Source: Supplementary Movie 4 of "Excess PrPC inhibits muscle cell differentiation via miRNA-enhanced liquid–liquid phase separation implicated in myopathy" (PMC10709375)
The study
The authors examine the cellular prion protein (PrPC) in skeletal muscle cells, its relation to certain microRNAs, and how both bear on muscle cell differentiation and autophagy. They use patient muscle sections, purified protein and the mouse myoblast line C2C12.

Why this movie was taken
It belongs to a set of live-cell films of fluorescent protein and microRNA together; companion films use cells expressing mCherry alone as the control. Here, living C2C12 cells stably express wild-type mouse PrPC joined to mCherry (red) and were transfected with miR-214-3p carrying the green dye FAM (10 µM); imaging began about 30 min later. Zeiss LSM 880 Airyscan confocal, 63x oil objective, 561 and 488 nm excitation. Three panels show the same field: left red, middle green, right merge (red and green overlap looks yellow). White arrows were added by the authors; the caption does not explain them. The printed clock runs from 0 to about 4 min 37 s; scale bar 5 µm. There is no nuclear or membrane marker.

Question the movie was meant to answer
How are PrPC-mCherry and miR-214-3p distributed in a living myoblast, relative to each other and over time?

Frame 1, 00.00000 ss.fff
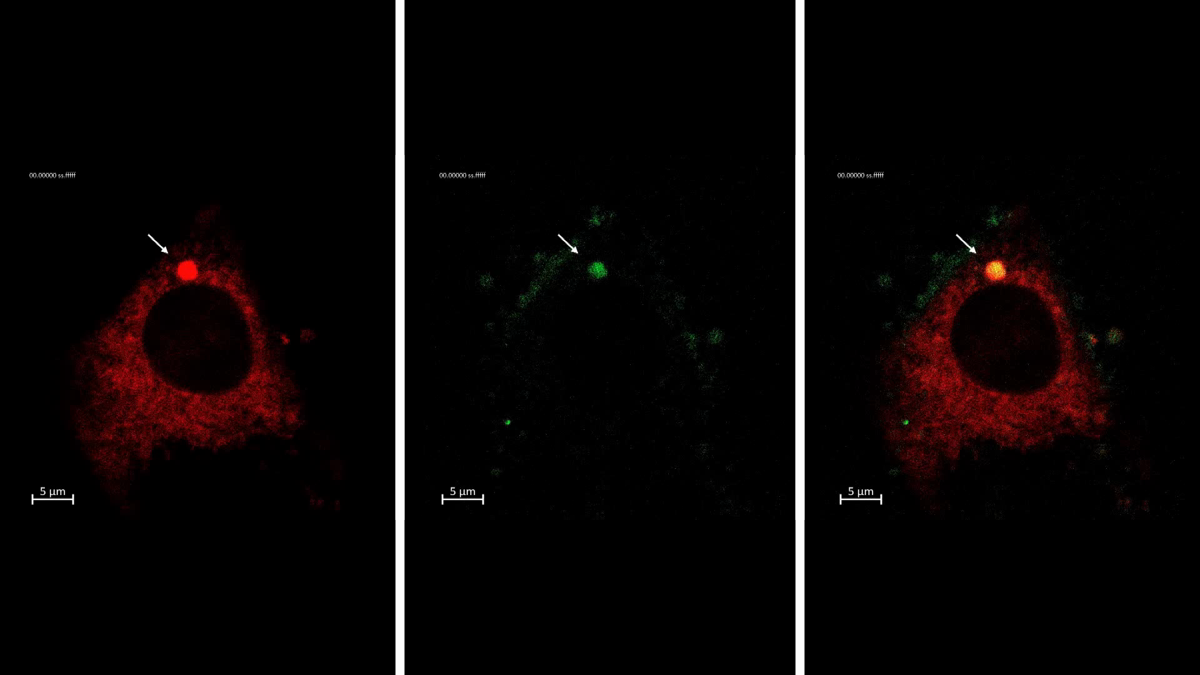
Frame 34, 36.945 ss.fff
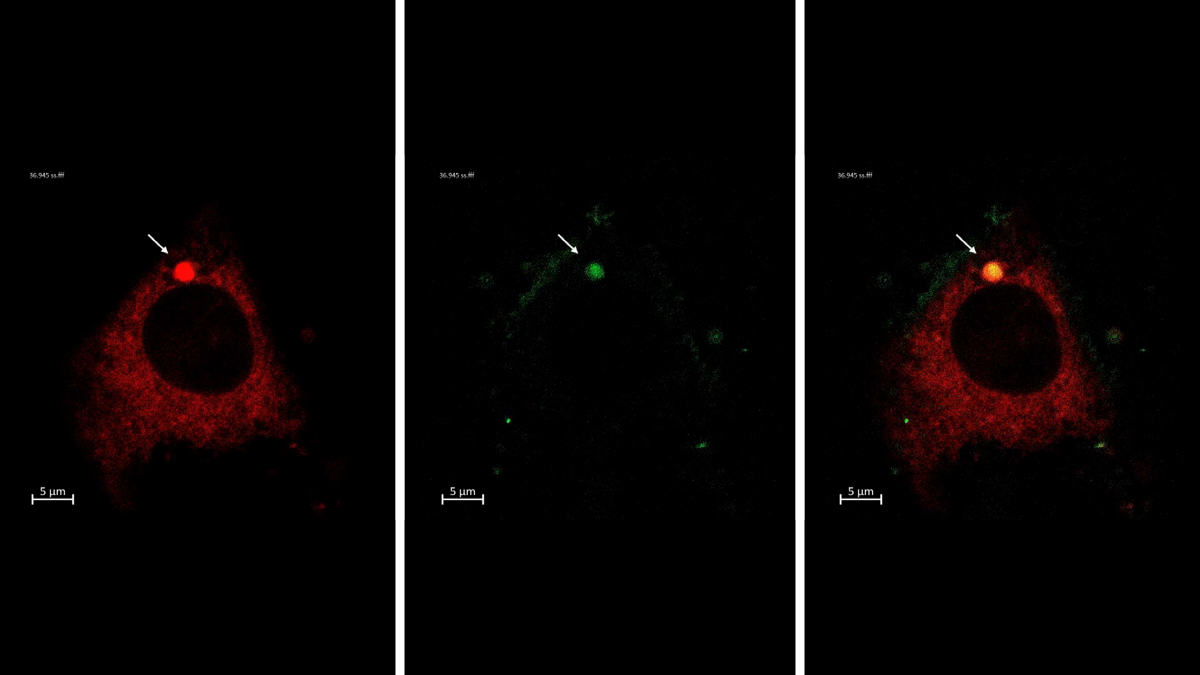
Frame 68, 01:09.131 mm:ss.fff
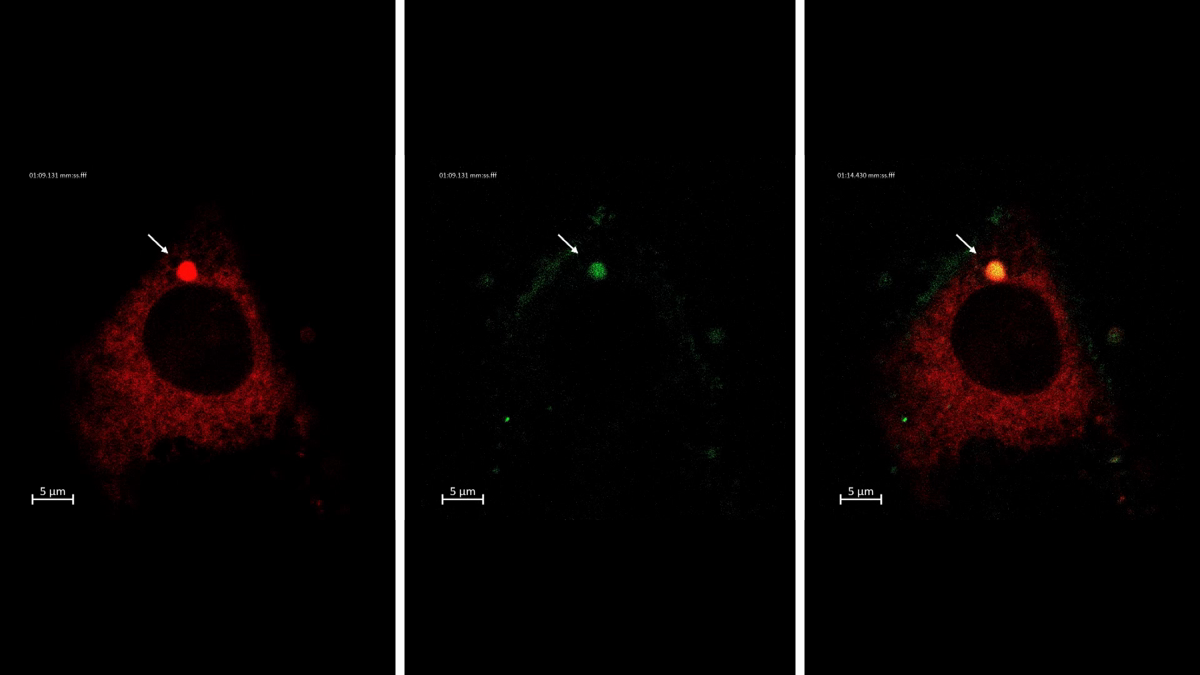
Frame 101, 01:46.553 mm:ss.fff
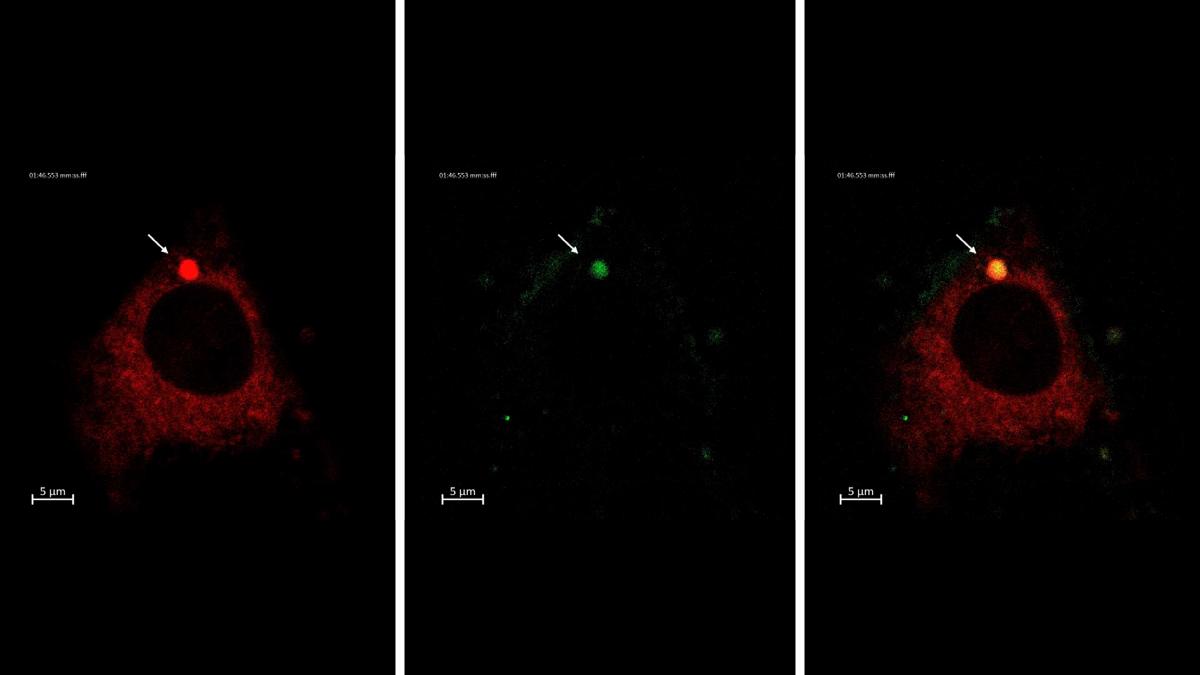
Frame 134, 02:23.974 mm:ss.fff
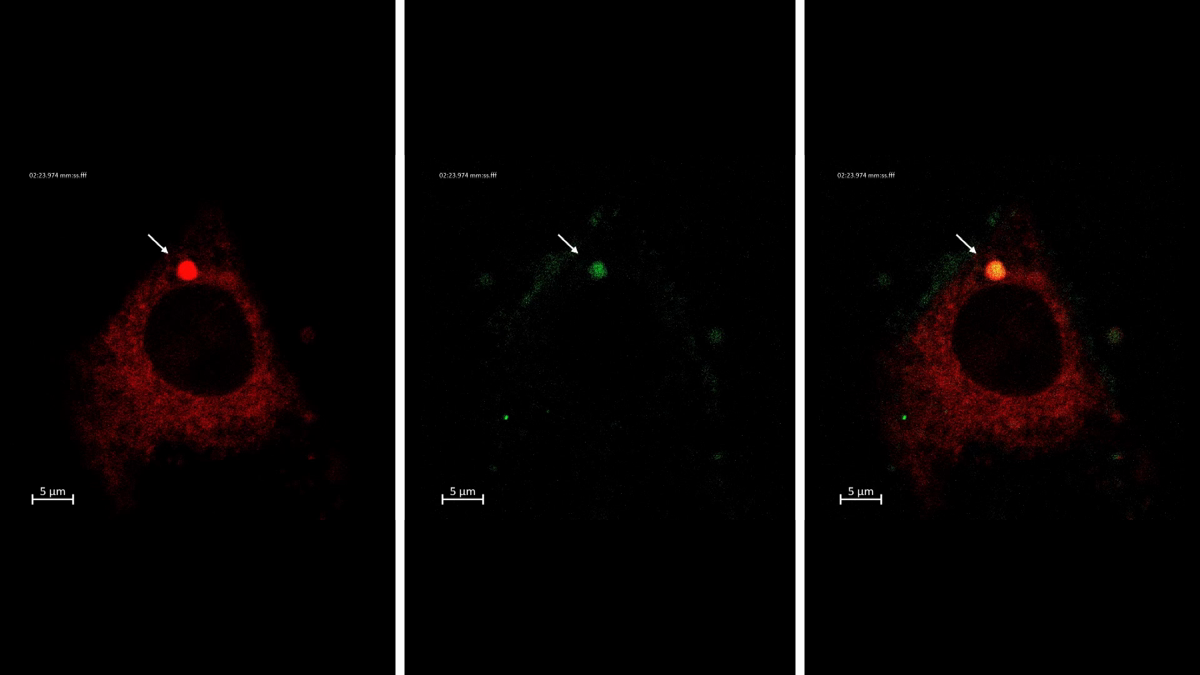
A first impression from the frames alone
One body holds nearly all the internal FAM seen with PrPC, with no visible cytosolic pool feeding it: a topology puzzle that may favour delivery by endocytosis. Seen: FAM-miR-214-3p is already enriched through the centre of one large PrPC-rich body at time 0, about 30 min after transfection, while cytoplasm and nucleus show almost no diffuse FAM at any time. Known: transfected RNA usually enters by endocytosis and escapes to the cytosol inefficiently, and PrPC is normally lumenal or extracellular-facing. Inference: if both molecules are in the lumen of one endolysosomal or autophagic compartment, they can meet without any escape. A cytosolic condensate would need escaped RNA, cytosolic PrPC and very strong partitioning that leaves the cytosol below detection. The film does not decide between these, but the missing cytosolic pool is evidence the notes did not use. An autofluorescent residual body is a further alternative.

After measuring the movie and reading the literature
Delivered RNA sits in one prion-protein-rich body
In one filmed muscle precursor cell, most of the green signal in the cell interior, taken to be the delivered RNA, sits from the first frame in one body rich in prion protein; this would fit RNA trapped in a membrane-bound compartment as well as the authors' droplet, but nothing in the film tests which it is.

Nothing in this film tests whether the body is enclosed by a membrane, how its RNA arrived, or whether its green is all FAM. No marker, uptake course, FRAP of this body or FAM-free film of these cells was available. What follows is one body in one cell.

The body lies beside the nucleus, is very rich in PrPC-mCherry and is green from the first frame. Green fills it, peaking at the centre. It accounts for about 83% of green in an eroded cell outline, but about 40% if the FAM-coated edge is counted. A second internal green dot lacks red enrichment. 'Nearly all' therefore holds only for the deep interior.

The missing cytosolic pool is partly a display effect: 62% of cytoplasmic and 91% of nuclear green pixels are exactly zero. A faint haze outside the nucleus survives averaging and appears in the brighter Fig. 8f. The mCherry-only cell of Movie 3 has a similar haze, so it does not depend on the PrPC fusion.

Body green shows no net gain and falls 27%. I saw no green spot approach, but the search left out the FAM-coated edge nearest the body and its positive control was a bright dot, so inflow is not excluded.

The topology argument is reasonable but inferred. mCherry is inserted at residue 37 of PrP and the RNA was delivered with TransIT-X2; a protein with its signal peptide should mostly be lumenal. One of two controls has a compact green body without the PrPC fusion, and published work finds most transfected miRNA mimic with or beside lysosomes. Shared endolysosomal lumen leads at about 45%. Against it, FAM dims in acid, wild-type PrP-GFP matches LysoTracker only sparsely, and in Movie 5 most red and green puncta do not overlap.

An empty cytosol at 30 minutes is also weak evidence, because released siRNA can leave the cytosol and gather in perinuclear structures or foci. Autofluorescence or mCherry-derived green stays at about 25%: red saturates, both colours fade alike, and off-cell particles can be equally red and green. The authors' condensate, about 20%, rests on in vitro droplets and on tests of a Cry2 construct.

The large body is absent from the one other PrPC film, which has a single small double-coloured punctum. The paper shows this colocalisation in Fig. 8f; I found no treatment of uptake or topology in the passages read. Vesicular retention of transfected RNA is known, so this is a caution about one figure.

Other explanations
1) 488 nm autofluorescence or mCherry-derived green in a residual body, about 25%. For: red saturates; body green fades much like cytoplasmic red (27% against about 31%); with clipped black, bleed-through from a very bright body cannot be excluded. Off-cell particles can be equally red and green (211 and 218 at frame 9), so double colour is not specific to a meeting inside the cell. Against: Movie 2 red 70 with green 0 (clipped) and Movie 3 nucleus red 94 with green 0.31 show low bleed-through at moderate red; at equal red, green is 29-31 on the body's north edge and 13-14 on the south, though a 1 px channel shift could do this; one off-cell particle is green with red 0, so green does not force red.

2) Cytosolic PrPC-miRNA condensate (the authors' reading), about 20%. For: round, filled body; in vitro droplets recruit FAM-miR-214-3p; FRAP and hexanediol effects are reported. Against: those cell tests used the light-clustered Cry2 construct; the signal peptide predicts a lumenal protein; most PrPC puncta in Movie 5 lack green. No fusion with incoming green was detected, within the limits of that search.

3) RNA that escaped earlier and gathered in AGO or unidentified foci, about 10%. Compatible with an empty cytosol; does not by itself explain the PrPC match.

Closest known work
Nearest: PMC3554668 (passages read): most transfected miRNA mimic or siRNA is vesicular, with or adjacent to lysosomes and away from Argonaute. Same delivery problem; no PrP. Left as new: only the application of this caution to one PrPC-rich body in one cell, untested.

PMC4482072 (passages read): siRNA release bursts, cytosolic depletion, perinuclear accumulation. No PrP; weakens the inference from an empty cytosol.

PMC9968291 (passages read): released siRNA disperses in about 20 s and collects in foci within 10-120 min. Same caution.

PMC3877647 (passages read): PrP with LAMP-1; mutant PrP-GFP in LysoTracker vesicles. No RNA; wild type only sparsely with LysoTracker.

PMC6541436 (abstract opening in search only; not opened): misfolded PrP reaches lysosomes via the surface.

PMC10709375 (source; passages and Fig. 8): same body, interpreted as a condensate.

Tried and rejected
- Bleaching as a test of FAM against bleed-through: body green (-27%), red-green halo particle and cytoplasm decay too similarly, and the body drifts.
- Linear bleed-through estimate from cytoplasm: rejected because red saturates and green black is clipped.
- Red-green centroid shift as proof of distinct signals: about -1 px in the body (-1.6 by another estimate), but off-cell particles shift by -0.6 to +1.7 px.
- A dip of mCherry at the control green body as a membrane test: no dip, but it sits in the edge gradient and moves. The second control spot shows red 127 against ring 104, within a gradient.
- Inflow search: negative, but blind at the FAM-coated upper-left edge and not calibrated for dim spots.
- Peaks at arrows and scale bars in automatic lists are annotations and were ignored.

